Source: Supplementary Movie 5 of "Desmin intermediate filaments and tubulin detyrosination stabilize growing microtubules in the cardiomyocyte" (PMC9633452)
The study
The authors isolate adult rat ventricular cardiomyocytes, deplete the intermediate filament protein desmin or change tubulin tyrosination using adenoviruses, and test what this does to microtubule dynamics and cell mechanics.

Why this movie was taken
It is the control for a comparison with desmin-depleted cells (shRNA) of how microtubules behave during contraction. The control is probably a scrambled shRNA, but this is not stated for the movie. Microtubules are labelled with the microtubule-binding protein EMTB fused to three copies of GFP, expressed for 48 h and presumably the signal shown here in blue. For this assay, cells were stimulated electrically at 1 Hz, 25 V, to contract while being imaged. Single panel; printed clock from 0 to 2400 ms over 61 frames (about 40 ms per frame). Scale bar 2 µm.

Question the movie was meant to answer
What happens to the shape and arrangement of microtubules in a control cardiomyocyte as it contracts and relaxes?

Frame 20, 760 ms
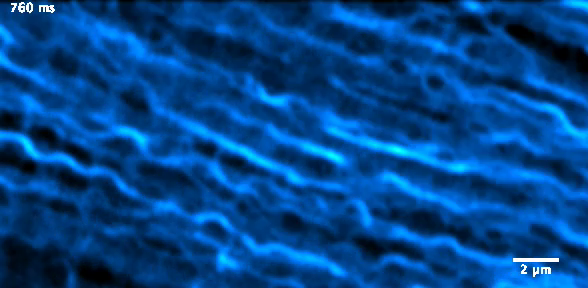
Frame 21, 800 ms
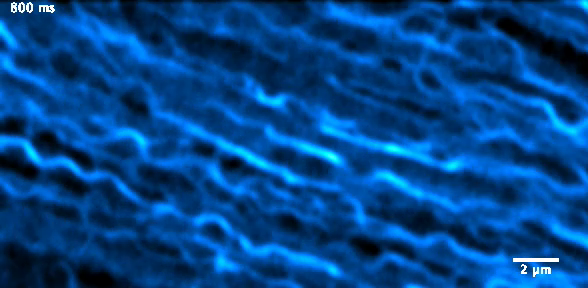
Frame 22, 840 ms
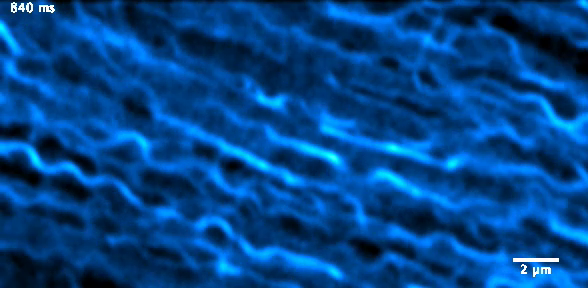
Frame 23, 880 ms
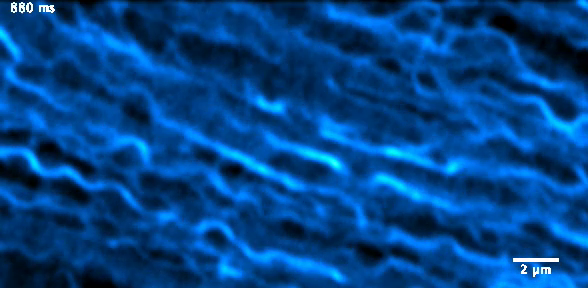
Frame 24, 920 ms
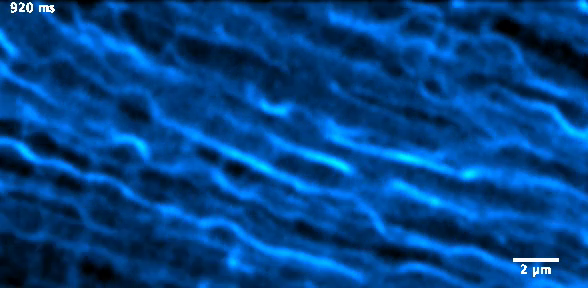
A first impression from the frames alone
Some arches seem to store more microtubule length than one shortening sarcomere gives up. Seen: on both beats one bundle rises into an isolated arch roughly 1.5 µm wide and, by eye, about 0.5 µm or more high, while stretches next to it on the same bundle bend much less. Known geometry: an arch of that size holds roughly half a micrometre of extra contour. A 1.9 µm sarcomere shortening by 10-13% frees only about 0.2-0.25 µm. Inference: microtubule may slide axially into the arch from neighbouring sarcomeres. That would mean lateral anchors are sparse or allow slip, rather than clamping at every Z-disc. This bears directly on how desmin could hold microtubules, because a filament locked at each Z-disc should show evenly shared bends. The estimate is rough and the contour is a 2D projection.

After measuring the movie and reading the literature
Tall microtubule arch shows no surplus length
In one beating rat heart cell a microtubule bundle bends into the same tall arch on both recorded beats, but the arch holds less length than the three shortening sarcomeres around it release, so it gives no evidence that microtubule slides in from farther away.

First, the limits: sliding itself could not be tested, because the movie has no marks on the microtubule and no Z-disc label. The desmin-depleted movie could not be traced, and the source figure for this experiment could not be opened. What follows is one arch in one cell over two beats.

When a heart cell contracts, a microtubule fixed at every Z-disc must bend to absorb the length its sarcomeres give up. The first reader suggested that one tall arch holds about half a micrometre, twice what one sarcomere frees, so microtubule must slide in from neighbours.

The arch is real and returns on 2 of 2 beats, 0.5-0.6 µm high. No frames are duplicated and saturation is negligible. But its bright top hides long limbs: trough to trough it is 3.1-3.4 µm wide, and so holds 0.21-0.33 µm. On painted arches the tracer recovered 0.21 of 0.22 µm and 0.88 of 1.05 µm, so half a micrometre would have been seen.

Transverse rungs, taken as Z-disc markers by inference, give the shortening. Over the three sarcomeres that contain the arch, 0.71-0.88 µm is freed and 0.28-0.38 µm stored, in 5 of 5 contracted frames with P at most 0.007 under rung error. The same sign appears in 18 of 18 usable comparisons using rungs on four sides, though by only 0.02 µm in the weakest.

The single-sarcomere test is weaker. Stored is below freed in 5 of 5 point estimates, but no frame is decisive (P 0.06-0.38), and distant rung bands sometimes give almost no shortening there. Across the whole bundle 28 of 35 segment-frames have stored below freed and 7 the reverse, five of them in the poorly tracked leftmost segment. Exchange of about 0.1 µm between adjacent sarcomeres is therefore not excluded. Length hidden out of the focal plane is not counted either.

A second site, a hook above the left part of the bundle, may gain more contour than its own sarcomere releases, yet balances over about three sarcomeres; overlapping strands confuse its rest trace.

The source paper already defines one- and two-sarcomere buckles, 1.5-1.9 and 3.0-3.8 µm, and this arch is close to the second. Sliding in place of buckling when detyrosination is suppressed is already described, as reviewed in PMC9039000. The movie gives no evidence that this arch draws length from beyond its neighbours, and it does not prove that anchors are fixed.

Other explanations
1. Axial sliding from neighbours (first reader). Against: no surplus over three sarcomeres. For: exchange of about 0.1-0.15 µm between adjacent sarcomeres is within error; at the hook the own stretch gains about 0.15-0.25 µm (up to about 0.4 if the rest step is spurious) while its sarcomere frees about 0-0.22 µm. Over three sarcomeres about 0.5-0.6 is freed and 0.3-0.45 gained. About 12%.
2. One weak or absent anchor, giving a two-sarcomere buckle. For: 3.1-3.4 µm trough spacing is close to the paper's 3.0-3.8 µm class. No anchor label, so untested; it is a variant of the best explanation.
3. Out-of-plane motion or overlapping strands. For: the bundle breaks up near u 180-210 px and its right end disappears; traced contour between rungs drops 0.7-1.0 µm at peak. Hidden out-of-plane contour at the arch itself would raise the stored value and weaken my balance; one focal plane cannot exclude it.
4. Display artefact. Rejected: no duplicate frames, saturation about 0.3%, return to near rest after each beat.

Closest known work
Nearest opened: PMC9633452 (source; passages). Same assay, buckle amplitude and one- and two-sarcomere wavelengths; it has no length balance. What is left as new is only that balance, on one arch, and it is negative.
Robison et al. 2016 (PMC5441927): attempted, not in the open collection. Known through PMC9039000 (opened, passages): suppressing detyrosination makes microtubules slide rather than buckle; network level, not per arch.
PMC13070253 (opened, passages): review; anchored microtubules buckle in short steep deflections, unanchored ones in a long gentle arc.
PMC11530518 (opened, passages): cites 13% shortening at peak in buckling cardiomyocytes.
PMC9013801 (opened, passages): sarcomere length variability is about 1.3-fold greater at end-systole in guinea-pig myocytes. PMC13574337 (opened, passages): heterogeneous single-sarcomere motion in stem-cell-derived myocytes. In the passages read, neither deals with microtubules.

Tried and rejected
Rung peaks including the bundle gave up to 27% shortening under the arch; judged biased by the bundle and a bright node, and replaced by bundle-masked bands. The unconstrained hook trace jumped strands in frame 21; a corridor was used, and its frame 48 trace missed the hook. Contour numbers from the desmin-depleted movie are discarded because the tracer failed. Below-bundle trough-window values for frames 22 and 47 are discarded for a misidentified rung. My first draft said stored was below freed everywhere except the leftmost segment; that was wrong, and the count is 28 of 35.

